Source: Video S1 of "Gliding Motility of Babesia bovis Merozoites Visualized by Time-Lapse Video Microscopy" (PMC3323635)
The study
Babesia bovis is a single-celled apicomplexan parasite that lives in the red blood cells of cattle. Merozoites are the form that invades red cells. The authors use live confocal microscopy of cultured parasites to study how merozoites behave outside the host cell and how they reach and enter red cells.

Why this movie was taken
It is part of the basic description of merozoite behaviour, with no inhibitor mentioned. Cultured bovine red cells, some infected with GFP-expressing B. bovis (Texas strain), were put on a glass slide and filmed at room temperature. Single panel: green is GFP made by the parasites; grey is the transmitted-light image, which shows the red cells. No red membrane or mitochondrial dye is mentioned for this movie. Frames were recorded at roughly one per second (0.8-1.5 per second); playback is stated as 6.7× real time. There is no printed clock or scale bar, so exact times and sizes are not known.

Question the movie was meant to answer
Do the parasites change position during the recording, inside or outside red cells, and if they do, in what manner, along what path and with what orientation?

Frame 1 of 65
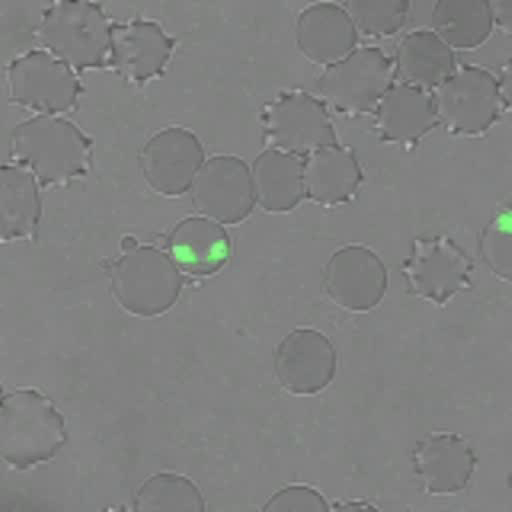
The infected red cell near the centre holds two *Babesia bovis* parasites, most likely sisters from one binary fission and close to leaving. Each GFP-filled body is tapered, and the two form a V with their narrower ends converging, which fits the paired pear-shaped stage, although one frame cannot show how mature they are. GFP marks the live parasites, while the transmitted light outlines their hosts.

In *Babesia* generally, a merozoite enters a red cell apical end first, soon loses the vacuole around it, and divides in the host cytoplasm. The daughters then break out and must find new cells quickly. Apicomplexans usually move by gliding, in which an actin-myosin motor under the parasite membrane pulls surface adhesins rearward against a substrate. The movie tests whether these merozoites travel, by what path and with which end leading.

For now, every visible parasite is inside a host: this pair, plus GFP in a second red cell at the field's edge. The central host still has a smooth, continuous outline, so there is no sign of rupture. Neighbouring red cells without GFP are potential targets. Many are spiky echinocytes, including uninfected ones, so the crenation probably reflects slide conditions rather than parasite attack.

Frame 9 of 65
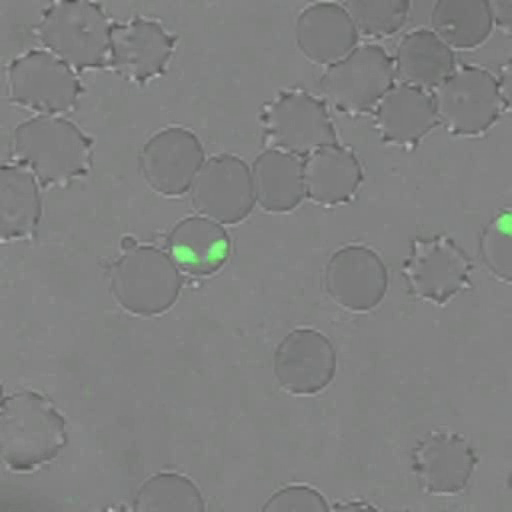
The sister parasites stay put inside their host over these roughly eight to ten seconds, holding the same V with narrow ends converging. Their outlines vary slightly, but no more than between neighbouring frames, so this is not evidence of gliding or turning. GFP stays concentrated in both bodies, which suggests intact parasite membranes, and the host's rim remains continuous, so egress has not visibly begun. The parasite in the edge cell is also stationary.

This stillness is a useful baseline: the parasites are not being carried around by flow or diffusing freely in the host cytoplasm. Crowding in a small host, or a remaining connection at their converging ends, could hold the pair in place, but the frames cannot separate these from a motor that is simply not yet active.

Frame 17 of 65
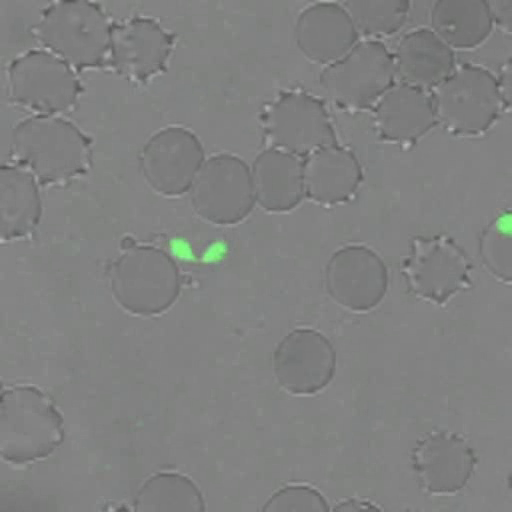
The host red cell has lysed, which starts egress, but the sister merozoites are probably still inside its ghost. The rim was still clear at frame 12, faint at 13, barely traceable at 14 and lost by 15, while the former interior lightened to match the surrounding medium by about frame 16. That sequence fits a sudden breach followed by haemoglobin escaping over a few seconds. Loss of the outline need not mean loss of the membrane: in a companion recording of this study with dyed membranes, the outline fades just as abruptly, yet a pale ghost remains and the parasites leave it later.

Both parasites keep their GFP, so the damage was selective for the host membrane. In related apicomplexans, cGMP and calcium signalling release proteases and pore-forming proteins that open the host; *B. bovis* has such a perforin-like protein, though it is not strictly required for egress (PMC10002801). Physical stress on the slide could also break a cell.

As the host failed, the sister beside the lone intact red cell jerked outward by about a fifth of a body length, its partner tilted by roughly 15°, and both outlines lengthened by about a tenth, perhaps released from confinement. Their narrow ends still meet, which makes crowding alone a weaker explanation for the V and favours a persisting link. Neither has glided away.

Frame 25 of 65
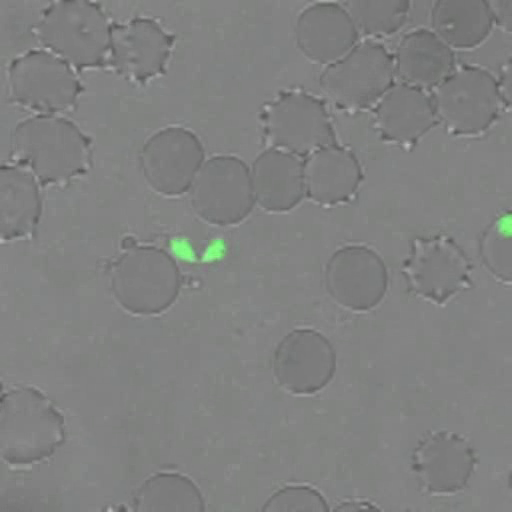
The sister merozoites pause after the host's collapse: for roughly eight to ten seconds they stay where it lysed, still in a V with their narrow ends nearly touching. The sister farther from the adjacent intact red cell may have tilted slightly toward its partner, but neither travels. Host lysis and gliding are therefore separate steps here, and losing the host did not immediately set the parasites moving.

Free bodies this small would be expected to jitter and drift, so their steadiness suggests they are held, probably by each other, by the unseen ghost or by adhesion to the glass. Gliding needs a grip on a substrate, but these frames cannot tell such a grip from passive trapping. Both keep strong GFP and a tapered shape, arguing against parasite lysis. The adjacent red cell neither dents nor wraps around them, so invasion has not visibly begun, and the parasite in the edge cell also stays put.

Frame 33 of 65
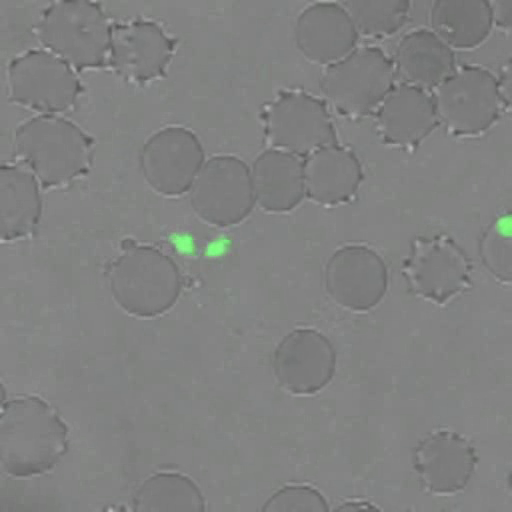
The sister merozoites start to part, the first clear change in their arrangement since the host lysed. Their narrow ends stay almost in contact, joined by faint GFP signal, until about frame 31. The sister beside the intact red cell changes outline and edges away over frames 30-32, and by frame 33 its partner has tilted and pulled back too, opening a distinct gap. The red cells beside them hardly move, so general drift is a poor explanation, although some cells farther off shift slightly.

A residual link from fission has probably given way, perhaps pulled apart by newly active parasite motors, although blur alone could bridge such close tips. In *Babesia*, daughters bud side by side in a V with their apical ends emerging first, and still-connected daughters are joined at their basal ends (PMC7289922). The joined narrow tips are therefore probably posterior, but no apical marker confirms this here.

Both bodies still lie within the area the host had occupied, so parting comes before escape from any ghost that remains. The change of outline could be active bending or rolling. The displacement is under a body length, so sustained gliding is not yet shown. Neither parasite visibly dents a red cell, and the edge parasite remains inside its host.

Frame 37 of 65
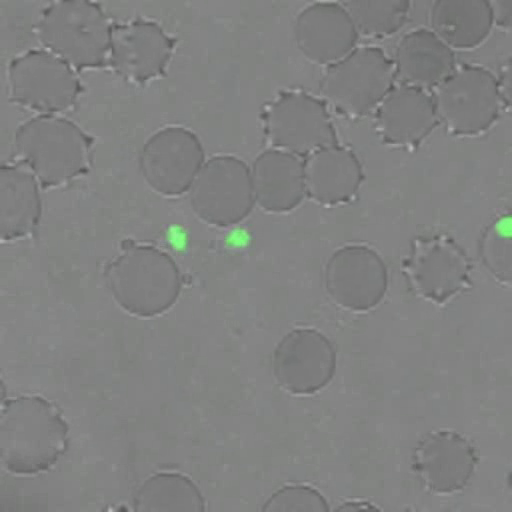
The sister farther from the lone adjacent red cell leaves the place of its old host, most likely by gliding. It moves close to a body length along its long axis, with the end that had faced its twin trailing, and crosses the line of the vanished host rim at frames 34-35. If a ghost still surrounded the pair, this is its actual escape. In *B. divergens*, the actin-dependent motor is needed to leave a permeabilised red cell but not to lyse it (PMC10002801), so a late burst of motility would fit. The travel fits the idea that the joined tips were posterior. After frame 35 it nearly stops and looks rounder, close beneath a red cell in the central chain. A small dark fleck is exposed where it had lain, possibly host remnant or residual parasite material.

Its twin behaves differently. It pivots within the old host's outline to point more toward the chain, shows a slight waist around frames 35-36, and begins to edge out by frame 37. The waist could be bending, or squeezing through ghost membrane, which is not visible here. Because the sisters move differently while nearby red cells stay put, bulk flow is unlikely. Each probably engages its motor independently, though recoil from the broken link could explain part of the first push.

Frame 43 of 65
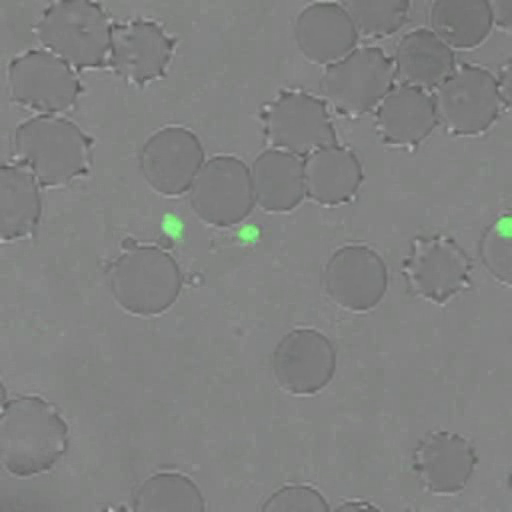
The sister beside the lone red cell now crosses the line of its vanished host rim too, completing the pair's departure from the lysis site one after the other. It advances until about frame 39, a little under half a body length along its long axis, then stops in the gap before the chain with its tapered tail still close to the old boundary. Its broad end leads and its narrow end trails, so this is real travel rather than just the earlier pivot.

Its twin rests until about frame 41, then shifts onward past the lower rim of its chain cell. Recoil from their broken link cannot easily explain a start this late, which strengthens the case for self-powered gliding. Intermittent motor activity or cycles of grip and release probably set the pauses.

Neither neighbouring red cell visibly dents or wraps, so if the twin touched its chain cell, it did not commit to invasion. The small blebs on the lone red cell were already there before the host lysed, so they are not evidence that the departing parasite damaged its membrane.

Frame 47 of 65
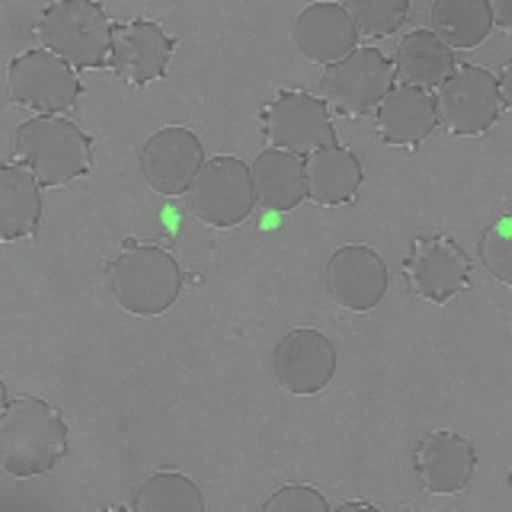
The sister farther from the lone red cell is now gliding convincingly: it covers about a body length in four frames while nearby red cells hold still. Its fastest step, between frames 45 and 46, is about a quarter of a red-cell diameter. It slides past the lower rim of one chain cell, then curves toward the next, its body swinging to follow the path. It is stretched along its course by frame 45, with the narrower end trailing, then looks shorter and rounder at frame 47 as its front meets the next cell's lower rim. That could be tilting or contraction on contact. Passing the first cell without entering suggests that proximity alone does not trigger invasion.

Its twin creeps about a third of a body length toward the upper chain cell, mostly after frame 45, its tapered tail still behind. A motor pulling surface adhesins rearward would explain this oriented travel, and the curve could reflect uneven grip or guidance along the rim. Contact with the second cell is likely by frame 47, because the parasite's front overlaps its rim, but no membrane wraps around either parasite and neither is visibly invading.

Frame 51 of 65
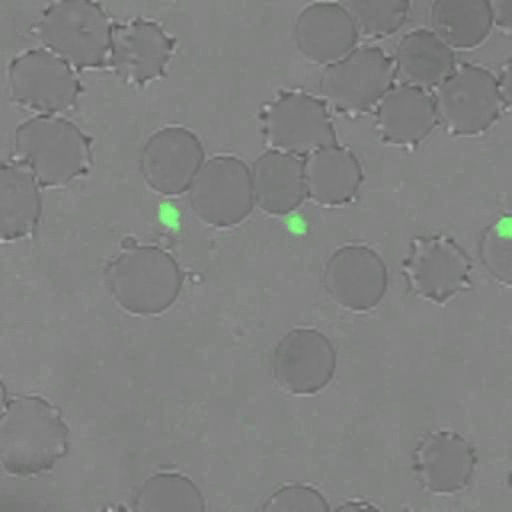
The sister farther from the lone red cell glides along the rim of the second chain cell it meets and appears to deform it. It covers roughly another body length in about four seconds, lying parallel to the rim with its narrow end trailing by frame 49 and pointing outward by frame 51. While it lies against the cell (frames 48-49), the rim looks flattened or slightly pushed in, although the parasite hides part of it. From frame 50 the rim behind it swings the other way and bulges outward by about 5% of the cell's diameter, while the rest of the chain holds still.

Pushing in and then drawing out as the parasite passes fits contact through surface adhesins that tug the membrane as the body moves on. In *B. divergens*, free merozoites likewise deform red cells on contact and often let go (PMC6148197). The parasite does not enter here. Its turn away from the rim weakens my earlier idea of guidance along it.

Its twin lunges about a quarter of a body length to the upper chain cell's rim at frame 48, then slips back by more than half that distance by frame 50 and stalls. A tail still anchored behind could have pulled it back; this reversal argues against steady drift.

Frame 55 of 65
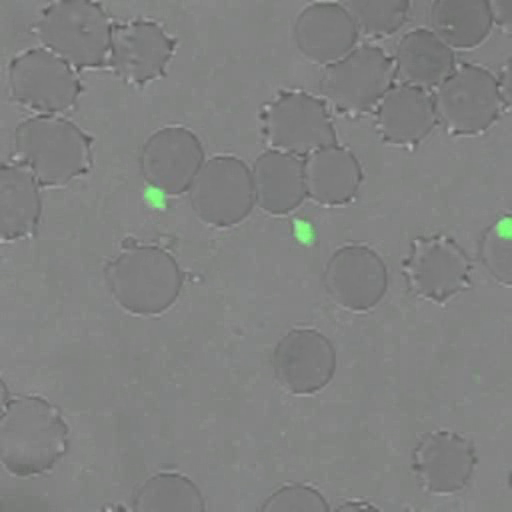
The sister that had stalled near the upper chain cell resumes gliding and reaches that cell's lower rim. It stays in place until about frame 53, drawn out with its narrow tail behind, then covers most of a body length in two frames, broad end first, as the tail shortens. The posterior probably held its grip until the motor pulled it free, although tilting could also change the outline. By frame 55 the parasite overlaps the rim, so contact is plausible, but it could be passing under or over the edge, and invasion has not been shown.

The farther-travelled sister is probably held by the red cell it has just passed. It nearly stops over frames 52-54 while that cell's lower rim stays drawn out toward it, then moves off at frame 55 as the rim begins to relax. A membrane stretched while the parasite stalls and slackening as it leaves fits an adhesive tether under tension, although no label shows one. Its narrow, trailing end is nearest the cell, so the grip is probably at or near the rear.

The sisters move in nearly opposite directions while the red cells' positions hold, again favouring self-powered gliding over flow. The edge parasite remains stationary inside its host.

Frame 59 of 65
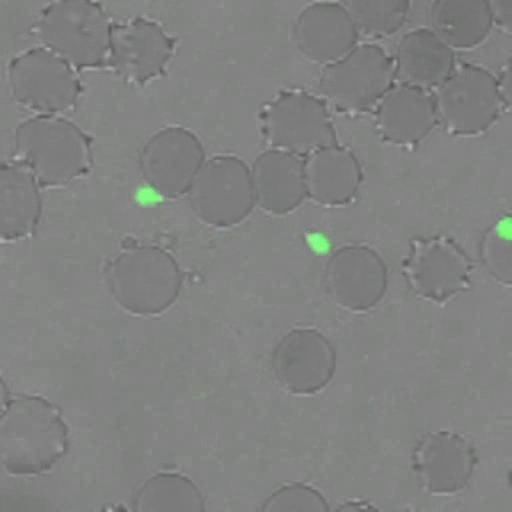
The sister at the upper chain cell turns away from it instead of invading. Its broad, leading end swings roughly 30° outward while its narrow end moves round toward the rim, mostly between frames 57 and 58, with little net advance. In apicomplexans, invasion requires the apical end to reorient onto the host. In *B. divergens* the broad end carries the apical complex (PMC6148197), so if *B. bovis* is alike, this parasite is doing the opposite. It may have failed to form a firm attachment, or simply pivoted on a grip elsewhere.

Its twin breaks free of the chain and glides about two-thirds of a body length, broad end first. It steps sharply at frame 56, just as the rim it had been drawing out springs most of the way back, nearly stalls, then edges forward again by frame 59. The paired release strengthens the idea of an adhesive tether letting go. The parasite now lies close to the isolated red cell, pointing toward it, but no dent confirms contact. Its body has also turned slightly back, opposite to its earlier arc, so a fixed body curvature alone is unlikely to steer it; shifting adhesion is more plausible.

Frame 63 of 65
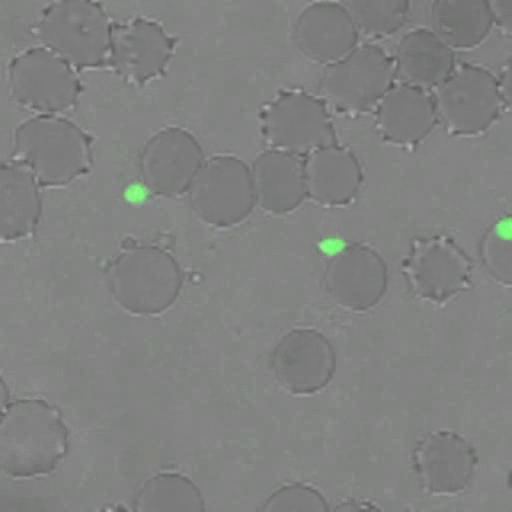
The sister at the upper chain cell follows its turn with travel, gliding broad end first past the rim instead of invading. It barely advances until frame 60, then speeds up, covering about half a body length by frame 63. Its narrow tail, which had lain against the rim, shortens until the body looks round. The trailing end probably loosened its grip as the motor carried the front forward, although tilting could also round the outline. The red cell stays put, but the parasite still adjoins its edge, so the encounter is not yet over.

Its twin advances a similar distance more steadily and swings roughly 40-45° while reaching the isolated red cell's rim. It now lies nearly tangential to that rim, so its earlier heading toward the cell has not become end-on entry. Its leading end looks more pointed by frame 63, which could reflect stretching, rolling or contact. The membrane shows no wrapping, so this looks like a glancing encounter so far, with steering continuing at the cell edge.

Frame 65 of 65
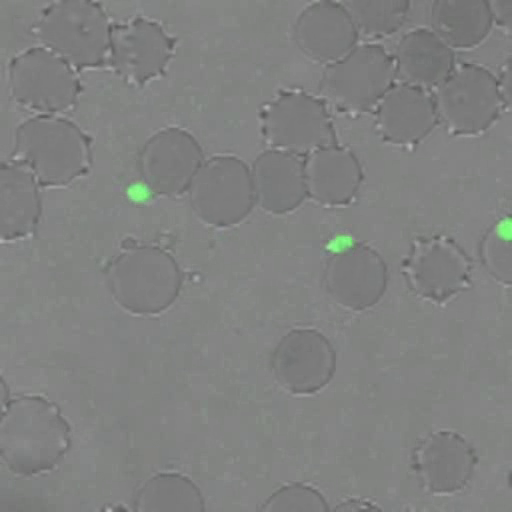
The sister at the isolated red cell is skirting that cell rather than entering it. It advances about a third of a body length, narrow end still trailing, while its leading end swings roughly 20° outward until the body lies along the rim. This supports a glancing encounter and makes local steering by the host surface possible again, though uneven grip on the glass would also fit. A slight waist appears at frame 65, probably from bending or rolling; an invasion junction is unlikely without end-on entry or membrane wrapping. Companion recordings of this study also show merozoites passing along a red cell's edge without entering it, so skirting is part of their normal repertoire.

Its twin stalls against the upper chain cell's rim and slips back slightly at the last frame, as if still held there.

By the end, the movie shows free merozoites gliding in bursts along curved, independent paths, usually broad end first, and tugging at least one red cell on the way, while the edge parasite remains stationary inside its host. Neither sister has visibly invaded.

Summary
*Babesia bovis* merozoites must leave one red cell and find another quickly, since they multiply only inside host cells. Times assume roughly one frame per second, so they are approximate. Two GFP-filled sisters, probably from one fission, sat still in their host as a V with narrow ends converging. The host's outline vanished over frames 12-15 (about 13 s), while both parasites kept their GFP, so lysis was selective for the host. The sisters then held the V for nearly 20 s inside the old host's outline, probably through a persisting link, an unseen ghost, or both, and parted at frames 31-33. They left that outline one after the other (frames 34-35 and 37-39), then moved independently in bursts, broad end usually leading. One ended about two red-cell diameters away, on a curved path past chain cells to an isolated red cell; its twin moved a little over one diameter to the upper chain cell. The first pulled out the rim of a chain cell as it passed, and the rim sprang most of the way back when it left. An actin-myosin motor pulling rearward on surface adhesins is the likely engine, known from other apicomplexans but not tested here. Neither sister visibly invaded, and the edge parasite stayed in its host.

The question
Yes. Free parasites change position; inside hosts, neither the pair (frames 1-12) nor the edge parasite (throughout) showed locomotion. Movement outside is stop-and-go and roughly along the long axis, usually broad end first with the narrow end trailing, and it includes pivots (frames 37, 58) and short backward slips (frames 48-50, 65). The fastest step is about a quarter of a red-cell diameter per frame. Paths curve and change bending direction (frames 43-65). The sisters move in nearly opposite directions while nearby red cells stay put (frames 43, 55, 65), which argues against flow. The movie answers clearly that free merozoites travel, and mostly clearly along what path. It answers orientation only partly, because no marker identifies the apical end and tilting changes the outlines. The broad end is apical in *B. divergens* (PMC6148197), which fits. The motor and its contact with the glass are inferred, and only three parasites are visible.

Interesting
1. The sisters waited nearly 20 s between host lysis and separation. A residual link, a trapping ghost or late motor activation could explain this. A companion recording with dyed membranes shows a ghost outlasting the fade, and *B. divergens* needs motility to leave a permeabilised cell but not to lyse it (PMC10002801). I am sure of the delay, unsure of its cause. A membrane dye in this setting, a calcium reporter and cytochalasin D would separate these.

2. The sisters reached or passed several red cells without entering (frames 43-65), even though one contact probably deformed a cell (frames 48-56). Contacts may have been too brief, the apical end wrongly placed, or these cells unsuitable. A companion recording does show a merozoite entering a red cell, so entry can be filmed this way. The outward pull on the rim is clear; the earlier inward push is less certain because the parasite hides it. Apical and host-membrane labels with three-dimensional imaging of many encounters would test this.

3. Motion looks tethered at the rear. One sister stalled while a red cell's rim was drawn toward its tail, then stepped off as the rim recoiled (frames 52-56); the other slipped back, then surged as its tail shortened (frames 48-55). Rear adhesions may release only when traction exceeds their grip. Confidence is moderate, because tilting could mimic the tail changes. Interference reflection imaging, less adhesive glass and adhesin-protease inhibitors could separate these.

